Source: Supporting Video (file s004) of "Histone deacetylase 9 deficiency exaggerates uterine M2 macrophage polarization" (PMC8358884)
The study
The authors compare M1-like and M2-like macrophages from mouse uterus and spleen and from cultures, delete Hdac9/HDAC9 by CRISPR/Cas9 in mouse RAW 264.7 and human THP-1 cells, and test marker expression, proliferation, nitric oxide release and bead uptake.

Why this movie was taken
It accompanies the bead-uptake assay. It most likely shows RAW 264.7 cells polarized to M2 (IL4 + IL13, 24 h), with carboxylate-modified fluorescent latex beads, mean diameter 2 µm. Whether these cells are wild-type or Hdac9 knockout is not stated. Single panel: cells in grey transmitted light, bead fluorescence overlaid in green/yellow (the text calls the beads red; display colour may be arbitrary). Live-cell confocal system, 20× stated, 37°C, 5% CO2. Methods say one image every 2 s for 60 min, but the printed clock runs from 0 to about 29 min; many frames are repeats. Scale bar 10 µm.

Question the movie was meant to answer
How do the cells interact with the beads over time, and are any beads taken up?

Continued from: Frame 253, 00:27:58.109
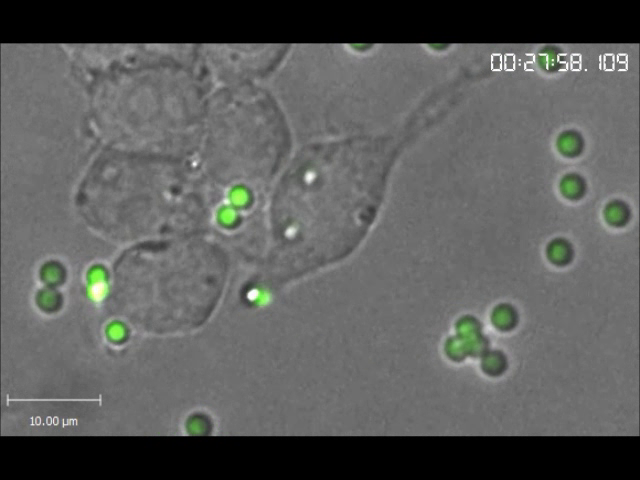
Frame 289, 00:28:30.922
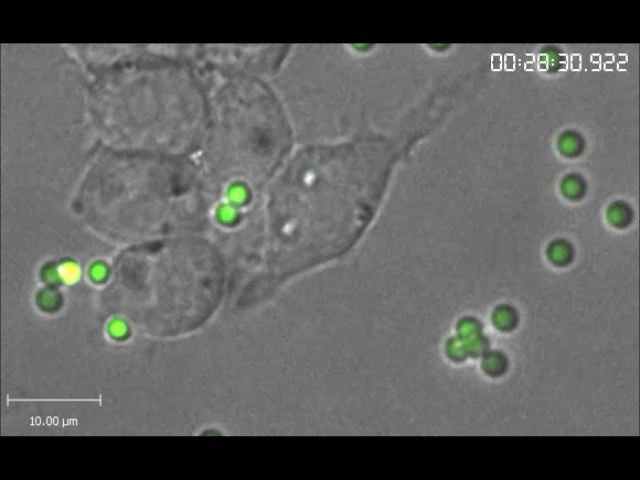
The macrophages lose both loose beads at their surfaces, but the lower cell first holds one briefly. The visiting bead stays close around the upper attached bead for about 25 s. For about 11 s of that (28:09 to 28:20) it barely moves, by about 0.2 µm, between the attached bead and the cell margin, where free Brownian motion would carry it a few micrometres. It had therefore probably formed a real but weak bond, to the membrane or to the other bead. It then breaks away and moves about 3 µm in the last 5 s to overlap a substrate bead. The attached bead itself hardly moves, consistent with firmer anchoring.

At the right-hand cell's lower tip, the other bead moves about 2 µm into the gap between the two cells, then vanishes within 6 s. Loss of focus is likelier than uptake, since engulfment would be slow and would not quench fluorescence. The tapered sheet is clear again once the bead moves.

The right-hand cell keeps its two beads over the cell body, each jiggling only a few tenths of a micrometre. It also shows fine spikes on its upper edge, probably filopodia, touching no bead. Shifting dark blurs over the lower cell and its upper neighbour fit beads overhead.

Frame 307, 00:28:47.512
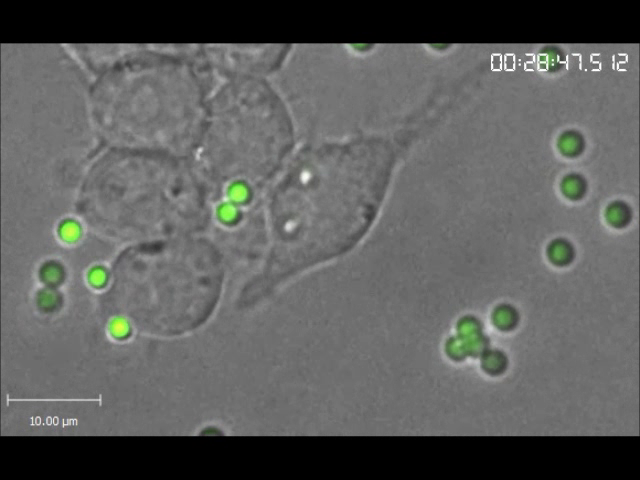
The macrophages hand a loose bead from one possible encounter to the next, without capturing it. The visitor beside the lower cell hardly moves for the first 5 s, then travels about 2 µm in each of the next two intervals, leaving the attached bead and ending within about 1 µm of the left-hand neighbour's free margin. Its departure argues against a lasting bond to the lower cell, and Brownian motion easily covers these distances. The left-hand cell extends no visible process or cup toward it. A dark patch grows inside this margin and then shrinks, which could be a brief ruffle or a bead overhead.

The lower cell's upper attached bead slides about 0.6 µm along its edge, which fits a flexible tether or moving membrane, but it does not move inward. Its lower bead and the central pair stay put.

The right-hand cell's upper-border bead shifts less than half a micrometre, and the deeper bead hardly moves and stays weakly fluorescent. Both are held about as steadily as the cell's own granules, which fits tight attachment or enclosure, but neither shows sustained transport, so internalization remains unproven. The fine spikes on the cell's upper edge become less distinct, through retraction or a focus change.

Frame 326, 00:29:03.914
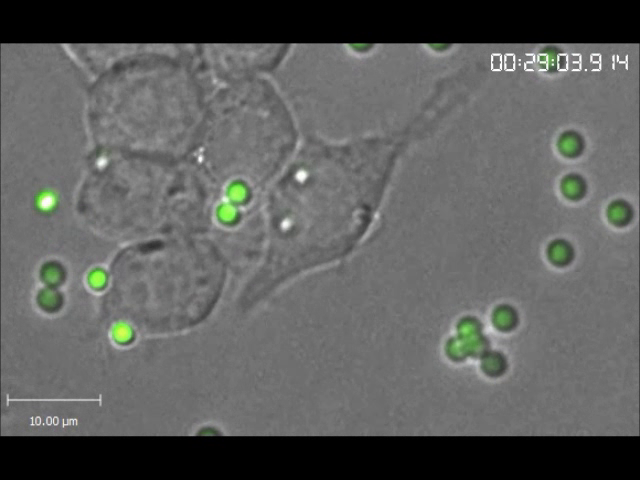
The left-hand macrophage loses one possible catch and may gain another, with no engulfment visible. The visiting bead moves about 2 µm to its free margin in the first 5 s, then probably leaves, since both beads seen in the medium afterward lie clear of the cell. A brief touch evidently formed no lasting bond.

On the same cell, a bright particle with weak fluorescence appears near the junction with its upper neighbour and stays in exactly the same place for at least 5 s. Dark blurs near there beforehand suggest a bead descending from the medium. A free bead would have moved by a few micrometres, so it is probably already bound, most likely to the upper surface.

This newly landed particle looks much like the right-hand cell's two held beads, with a bright core and little fluorescence. A bead resting on top of a cell can therefore look the same as the candidates for uptake, so their appearance does not prove they are inside. Both remain over the cell body.

The right-hand cell's outer edge forms a small curved fold, probably an actin ruffle, touching no bead. The lower cell's lower bead slips about half a micrometre outward, consistent with a flexible attachment.

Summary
Macrophages take up particles in steps: encounter, receptor binding, actin-driven wrapping and inward transport. Here, encounter and apparent binding are visible, but wrapping is not. At 0 min several cells already have beads at their surfaces. By 24:11 the cells have reshaped, the right-hand cell's long process is thicker and a new bead sits at that cell's upper border, though the route between is unrecorded.

From 24:11, suspended beads arrive by Brownian motion, with flow for the longest trips; no process visibly reaches for them. Most leave, including beads at the long process (25:17–25:23, 26:57–27:08) and one beside the lower cell that is held for about 11 s and then escapes (28:09–28:31). Others stay: the central pair near the cell junctions, two at the lower cell's margin and one at the right-hand cell's upper border.

The right-hand cell also keeps a newly arrived bead at its lower edge from 24:27 to 25:34. By 26:13 it has moved about 3 µm over the cell body and lost its fluorescence, but a pale outline continues its track without a break. Fluorescence returns as a trace at 26:46 and clearly at 27:24, and the bead is still there at 29:03.

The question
The movie answers this partly. It clearly shows that many encounters are brief while some beads stay with cells for minutes (24:11–29:03), as expected for binding. It does not prove uptake. The best candidate is the right-hand cell's lower bead. It moves inward and is then held more firmly: about 0.6 µm of movement between images 5 s apart at the margin (24:27–25:34), but about 0.2 µm over the cell body (27:41–29:03), close to that of the cell's own granules. The upper-border bead, which moves about 1 µm from the junction between 26:57 and 27:24, is another. Firmer holding fits enclosure but also tighter surface binding. No cup or closure is seen, and a bead that had just landed on another cell looks the same (28:58–29:03). The missing early period could also hide uptake. With genotype unstated and few cells, nothing can be concluded about Hdac9.

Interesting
1. The lower cell keeps two beads at its margin without visible engulfment, yet both change height: the lower one brightens about fourfold between 25:34 and 29:03, and the upper one dims by half and recovers, while substrate beads stay constant. They are probably carried on moving membrane rather than stuck to the substrate, so binding may be uncoupled from wrapping. In human macrophages, scavenger-receptor blockade nearly abolished latex-bead binding, while cytochalasin D spared binding and cut internalization by about 90% [PMC2527561]. Moderately sure. Z-stacks over time, receptor blockade and IgG-coated beads would test this.

2. The right-hand cell's two beads appear bright in transmitted light but only weakly fluorescent, unlike substrate beads. They probably sit higher, on the cell or inside it. Fairly sure about height, unsure about internalization. Z-stacks with a membrane dye, plus antibody labelling of exposed beads, would separate these; cytochalasin D would test whether the inward step and firmer hold need actin.

3. The cells form curved folds and spikes that mostly touch no bead, while the long process fails to retain passing beads. Ruffling may be constitutive sampling rather than prey-directed, and the process poor at capture. Low to moderate confidence, with few encounters. LifeAct imaging with and without beads, and beads placed by optical trap on process or body, would test both.

